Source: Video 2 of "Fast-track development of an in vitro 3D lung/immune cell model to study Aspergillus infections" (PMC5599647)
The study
The authors grow primary human airway epithelial cells on porous membrane inserts at an air-liquid interface, either with medium pumped through the chamber (perfusion) or under static conditions, and compare the cultures. In later experiments they add immune cells and the fungus Aspergillus fumigatus.

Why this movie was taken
It is part of the description of the epithelium alone, grown under perfusion and imaged live. The text places it with the normal human bronchial epithelial (NHBE) cells. Red is fluorescent wheat germ agglutinin (WGA), which binds glycoproteins of the cell membrane and is used to stain the cell surface; green is MitoTracker, used for mitochondria. The main text says latex beads were added; their colour and size are not given. No fungus or immune cells are mentioned. It is a single panel of 13 frames, with no clock; the frame interval and the culture day are not stated. Scale bar 10 µm. The paper does not identify individual shapes in the frames.

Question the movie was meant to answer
Is there movement at the surface of the living epithelium, and what does it look like?

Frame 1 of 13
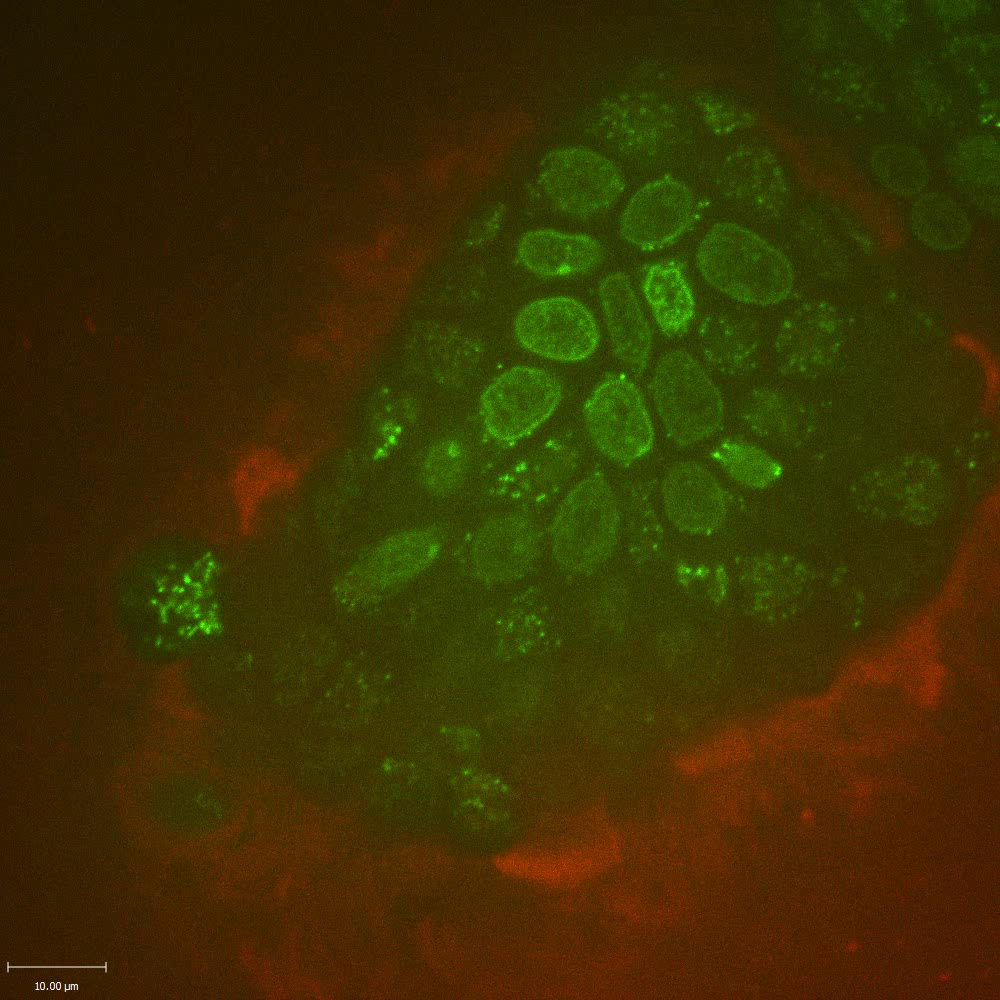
This is a living human airway epithelium, in which ciliated cells normally beat in coordinated strokes to move the mucus secreted by goblet cells, while basal cells renew the layer. The movie asks whether its surface moves; beads, if visible, could act as tracers of surface flow.

The focal plane probably cuts through a raised mound of cells. WGA, which binds sugars on surface glycoproteins, forms an irregular border around the mound and hardly marks cell boundaries inside it. That fits dye reaching the exposed apical surface, where membrane, cilia and mucus could all bind it, while tight junctions keep it out from between the cells.

Inside, MitoTracker marks punctate mitochondria, some clustered in patches and some hugging smooth ovals about 6–10 µm long. The ovals are probably nuclei with weak off-target dye, since mitochondria ring them, though small cell profiles are possible. Patches of puncta without an oval would then be cells cut above or below the nucleus. Retained dye suggests many cells are energised, but does not measure their activity. One rounded cell at the mound's edge has especially bright mitochondria; it may be bulging or being shed.

The WGA-rich border is thick and ragged, with blunt projections that could be ciliary tufts or mucus. One frame cannot show beating, and no bead is identifiable with confidence.

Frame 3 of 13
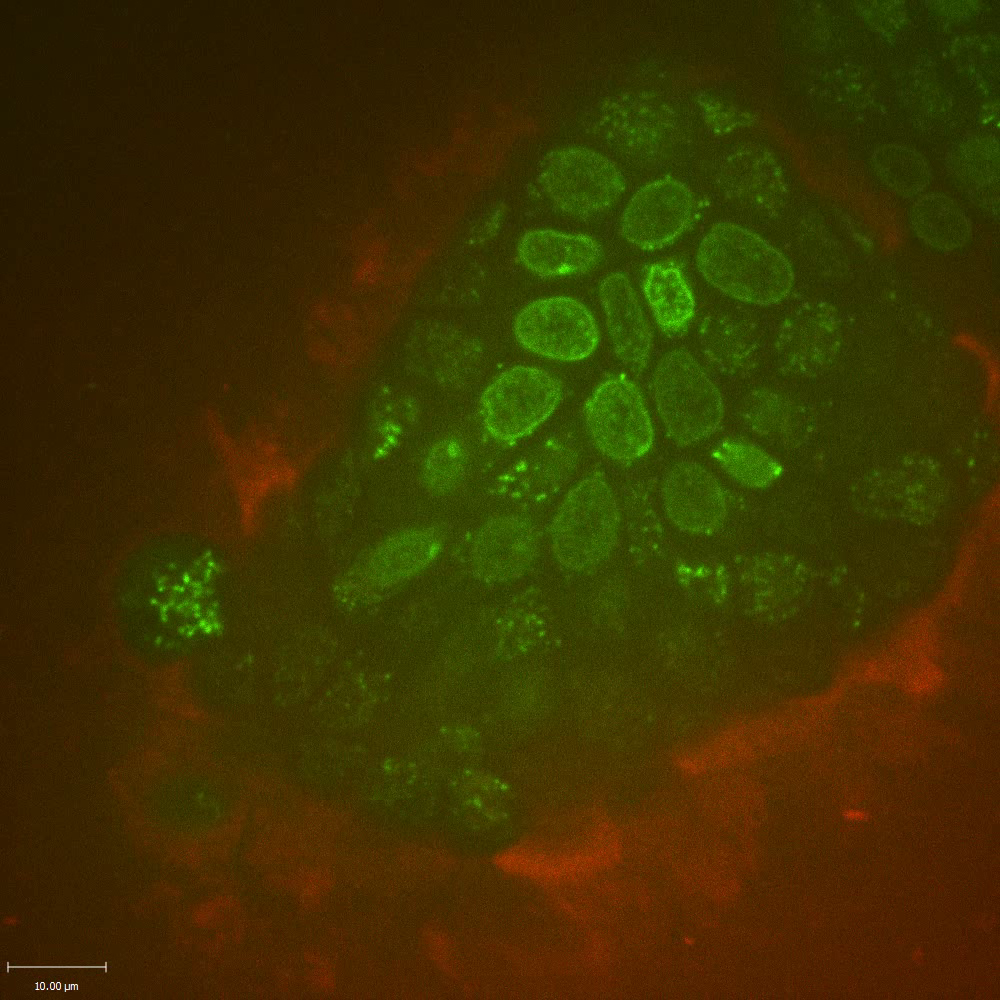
The surface of the epithelium is moving while the cells beneath it hold still. Over these frames the WGA-labelled fringe changes shape from one frame to the next: beside the rounded cell, a blunt projection reaches out into a pointed extension several micrometres long. At the mound's lower edge a single thin strand swings into view in frame 2 and fades in frame 3. Loose strands off the mound's lower end, beyond the rounded cell, also rearrange. The nuclei and mitochondrial clusters keep their places, so stage drift or contraction of the whole mound cannot explain this.

The tufts' bases stay attached while their outer parts shift, as expected of beating cilia, or of mucus strands they stir. Elsewhere, WGA labels beating cilia in living human trachea, with a mean rate near 12 Hz (PMC7468155), and detached cilia from nonsmokers average about 7 µm (PMC2790614). Widely spaced frames would catch such a beat at arbitrary phases; stroke and frequency cannot be read here.

Small WGA-channel particles off the surface appear and vanish between frames, one as a streak about 2.5 µm long, so the fluid is probably moving too. They could be beads, mucus or debris, and none can be followed for direction. The rounded cell has not detached.

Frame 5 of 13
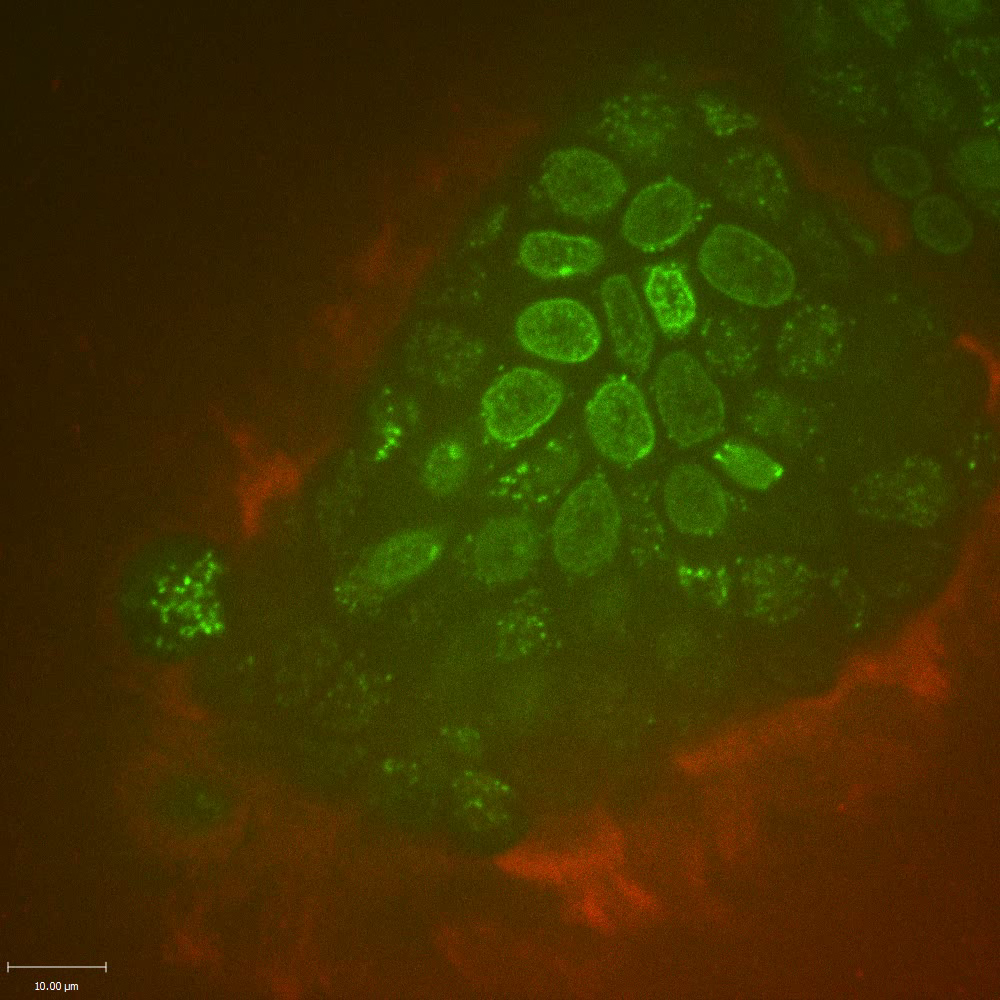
The surface fringe is moving back and forth, which favours beating cilia over mucus simply drifting past. The pointed extension beside the rounded cell is gone in frame 4 and partly back in frame 5, so it is changing position or moving through the focal plane. A tuft on the opposite flank likewise goes from a compact wedge to thin, splayed strands and back to a wedge, on the same base.

At the mound's lower edge, strands gather in frame 4 and by frame 5 fan out like fingers, about 6 µm into the fluid. Bundled cilia could do this, as could mucus tethered to them; WGA binds both. The smooth WGA-rich band between tufts barely changes, but faint WGA-labelled sheets just beyond it do, so the band may be apical membrane or cilium bases rather than a non-ciliated stretch. The WGA-labelled sheet in the cleft facing the neighbouring mound stays as still as the cell interior, so the motion elsewhere is not a flicker of the label; that sheltered surface may lack cilia or room to move.

The streaked particle is gone by frame 4, with no traceable path. Nuclei, mitochondria and the rounded cell hold their places, so the movement remains confined to the surface.

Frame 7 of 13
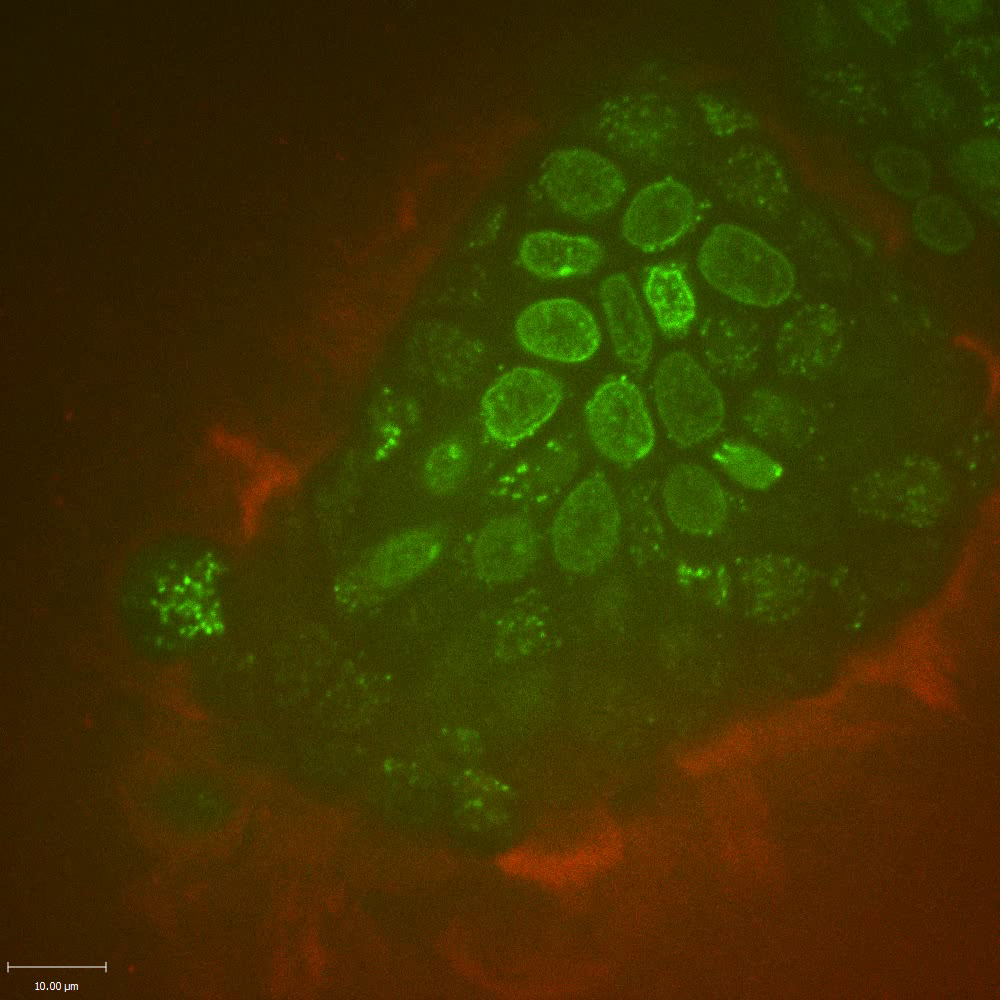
The surface tufts keep returning to similar shapes, which strengthens the case for cyclic ciliary motion. The tuft on the flank opposite the rounded cell again thins to a narrow strand in frame 6 and is a broad wedge again in frame 7, so it has shown a wedge in every odd frame and thin strands in every even one. This alternation does not give the beat rate, because sparse sampling can turn a fast beat into an apparently slow one.

The lower-edge fan closes: in frame 6 its strands gather into a sideways lobe with thin curved strands trailing from it, and in frame 7 all are gone, while its WGA-rich base stays put. The base is probably apical membrane with the lower parts of cilia; the strands could be cilia or tethered mucus that swung out of focus or came away. Beside the rounded cell, the extension strengthens and bends outward into a hook in frame 6, then straightens into a shorter, thicker arm in frame 7. One tuft is thus extended while its neighbour at the lower edge is folded.

Particles off the surface still cannot be followed between frames, so no flow direction can be read. The nuclei and mitochondria remain in place.

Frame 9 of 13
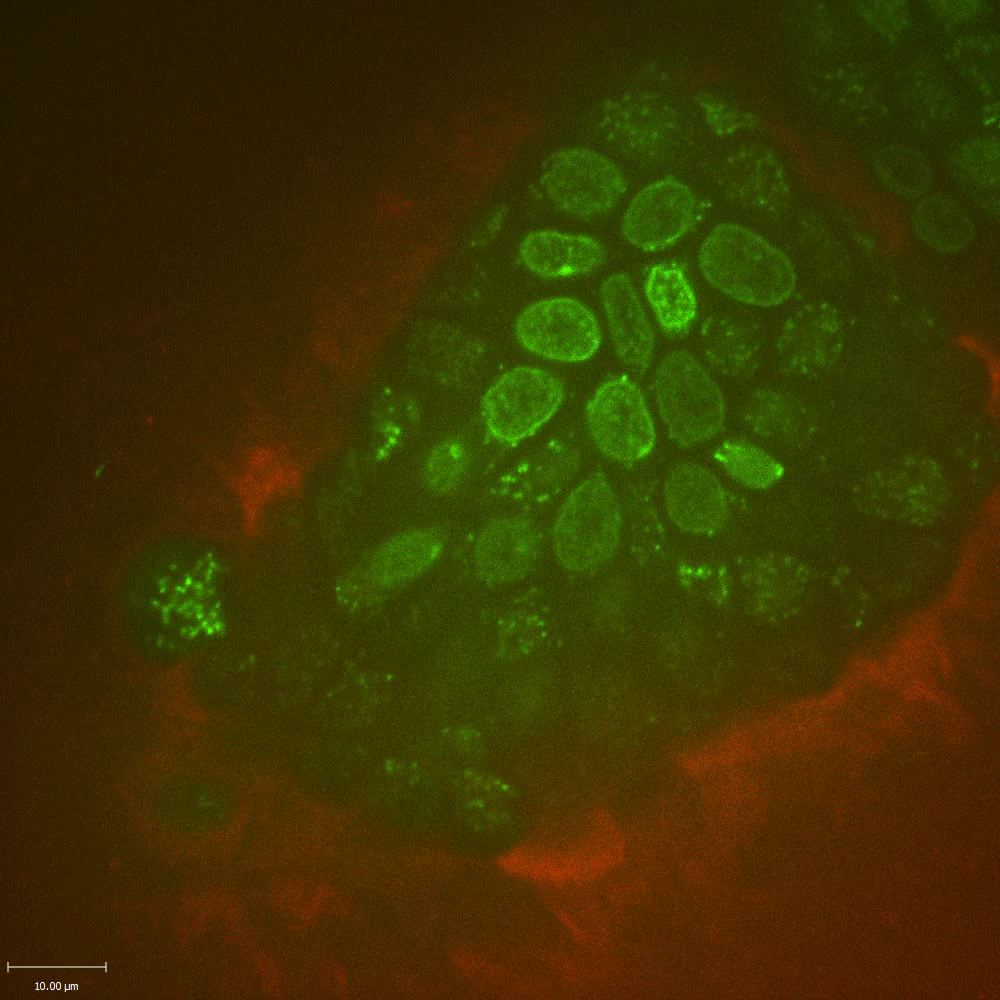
The fringe keeps cycling through poses. The extension beside the rounded cell changes direction before it closes: in frame 8 the outward arm is replaced by a broad column about 5 µm tall that leans toward the mound, with a fine spur, and only in frame 9 does the tuft become compact, its base still attached. On the opposite flank, the wedge loses its outward foot in frame 8, then regains thin, splayed strands in frame 9. At the lower edge, a fine strand reappears beyond the stable WGA-rich base, much like the single strand of frame 2. Off the mound's lower end, beyond the rounded cell, a bright straight bundle stands out in frame 8 and is gone in frame 9. Such repeated, reversible bending on fixed bases is what motile cilia, or mucus tethered to them, should produce; one-way drift in the fluid would not restore these shapes.

A short streak in the MitoTracker channel appears off the surface only in frame 9. It could be a bead, or debris from a shed cell, blurred by moving during exposure. WGA-channel specks also change position, but none can be matched with confidence, so flow direction remains unknown. Nuclei, mitochondria and the rounded cell stay in place.

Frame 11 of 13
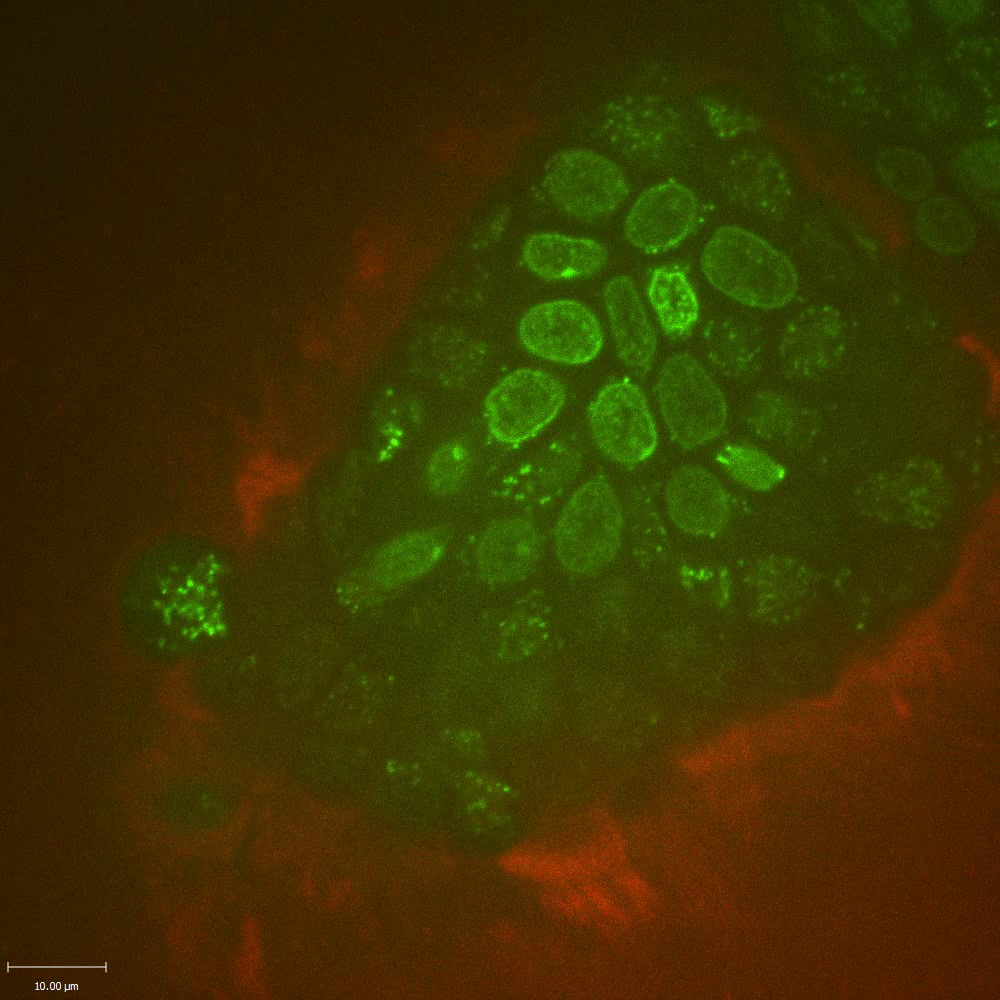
The tuft at the mound's lower edge swings back into the finger-like fan it had in frame 5. Strands reappear on the same WGA-rich base in frame 10 and spread into a brighter fan several micrometres long by frame 11. My earlier suggestion that they had come away now looks less likely; they probably left the focal plane and returned. Strands of about cilium length, repeatedly refilling one site, fit bundled cilia well, although tethered mucus pulled by cilia could still look this way.

On the opposite flank, the splayed strands of frame 9 give way to a blunt wedge, then to a thinner fringe with a short, bright strand beside it. The tuft next to the rounded cell stays compact, so neighbouring sites still appear in different poses, as unsynchronised or sparsely sampled beating would produce.

The nuclei shift together by only a fraction of a micrometre, too little to explain the fringe. The MitoTracker streak is gone by frame 10, so flow direction remains unknown.

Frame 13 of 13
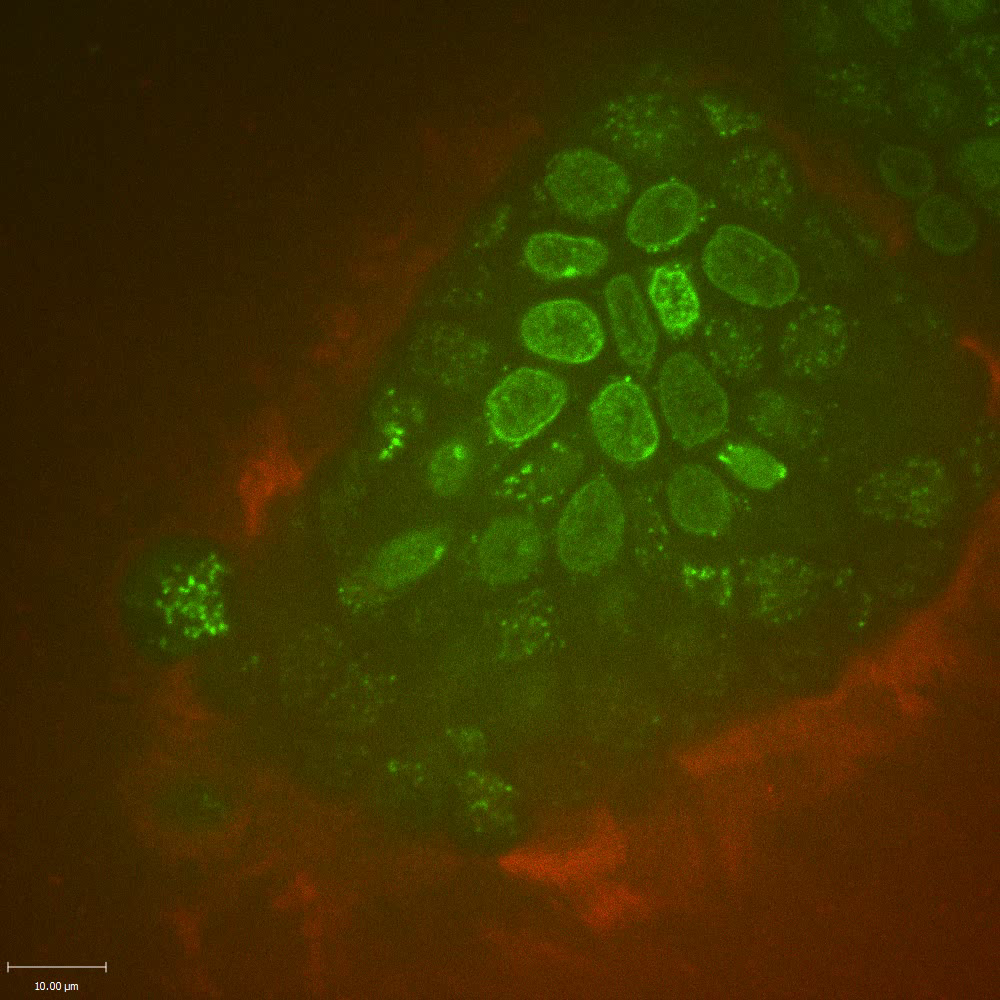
The surface keeps moving to the last frame, on the same attached bases. The lower-edge tuft closes its finger-like fan into a blunt, sideways lobe in frame 12, as it did in frame 6, then in frame 13 leaves a fainter lobe still reaching about 5 µm out, partly separate from the base, probably strands bending through the focal plane. The passage from strand to fan to lobe has thus run twice in the same order, six or seven frames apart. On the opposite flank, the fringe thickens into a bright-tipped wedge, then thins to a paler wedge with a small outward foot. The tuft beside the rounded cell stirs again: it splays outward in frame 12 and sends up a faint, narrow point in frame 13.

Faint WGA-labelled sheets and strands beyond the smooth band between tufts also keep changing shape; they may be out-of-focus cilia or mucus.

Nuclei and mitochondria again shift by only a fraction of a micrometre, and the rounded cell remains attached. The movie therefore shows local, reversible surface motion, best explained by beating cilia, perhaps stirring tethered mucus. It does not establish beat rate, coordination or directed transport, as no bead can be followed.

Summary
In a living human airway epithelium, ciliated cells normally beat to move fluid and mucus while the cells beneath stay anchored. This movie fits that division of labour. WGA marks an irregular fringe on the exposed surface of what is probably a raised mound but hardly enters between its cells, as expected if tight junctions keep it out. Within the mound, MitoTracker marks punctate mitochondria and, more weakly, smooth ovals that are probably nuclei.

With no clock, times are frame numbers. The fringe changes shape throughout, along most of the exposed border, and its main tufts keep their bases attached. The lower-edge tuft is compact in frame 1, shows a single strand in frame 2, fans about 6 µm out by frame 5, gathers into a lobe in frame 6 and is compact in frames 7–8; it then runs through strand, fan and lobe again in frames 9–12, with a fainter lobe left in frame 13. The tuft beside the rounded cell extends by frame 3, retracts in frame 4, extends again in varying directions through frame 8, is compact in frames 9–11, then splays again. Nuclei and mitochondria together drift only about half a micrometre.

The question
Yes, the surface moves: WGA-labelled tufts several micrometres long bend, splay and return on fixed bases, at separate sites in different poses. The movie answers clearly that movement exists, but only partly what it is. Frames 1–8 show the lower-edge tuft fanning and closing once, and frames 9–13 show it fanning and folding again; frames 3–9 show the tuft beside the rounded cell extending and retracting. The steady nuclei rule out stage drift as the cause, and the still WGA-labelled sheet in the cleft facing the neighbouring mound argues against flicker of the label. Beating cilia are the best explanation: the 6 µm reach is close to the roughly 7 µm of human airway cilia (PMC2790614), and WGA is known to label beating cilia in living human trachea (PMC7468155). WGA also binds mucus, however, and tethered strands pushed by cilia or perfusion flow could look similar. The authors' legend presents the movie as mucociliary clearance and cilia activity; the activity is visible, but clearance is not shown. Beat rate, stroke, coordination and transport remain unknown, because sampling is probably too sparse and no bead can be followed.

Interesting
1. The rounded cell at the mound's edge packs bright mitochondria toward the mound and stays attached throughout. It may be a cell being extruded or a bulging secretory cell; my confidence is low. Z-stacks, longer imaging, a caspase reporter and cell-type markers would separate these.

2. MitoTracker intensity differs between neighbouring ovals, some with bright rims and one small, strongly labelled one. This could reflect cell type, focal depth, stress or low membrane potential sending dye to other membranes; my confidence is moderate that the ovals are nuclei, low on the cause. A DNA dye, TMRM with an uncoupler, and z-stacks would test this.

3. Neighbouring tufts repeat at different intervals in the same frames: the opposite flank alternates between wedge and thin strands every other frame through frame 8, while the lower edge returns to similar poses after six or seven. Sparse sampling hides the true rates, but sites locked to one steady beat should recur together, so they may beat at different frequencies, or be disturbed by mucus. With 13 frames my confidence is low. High-speed imaging above 100 frames per second with perfusion stopped, followed by acetylated-tubulin and mucin staining of the same field, would decide.

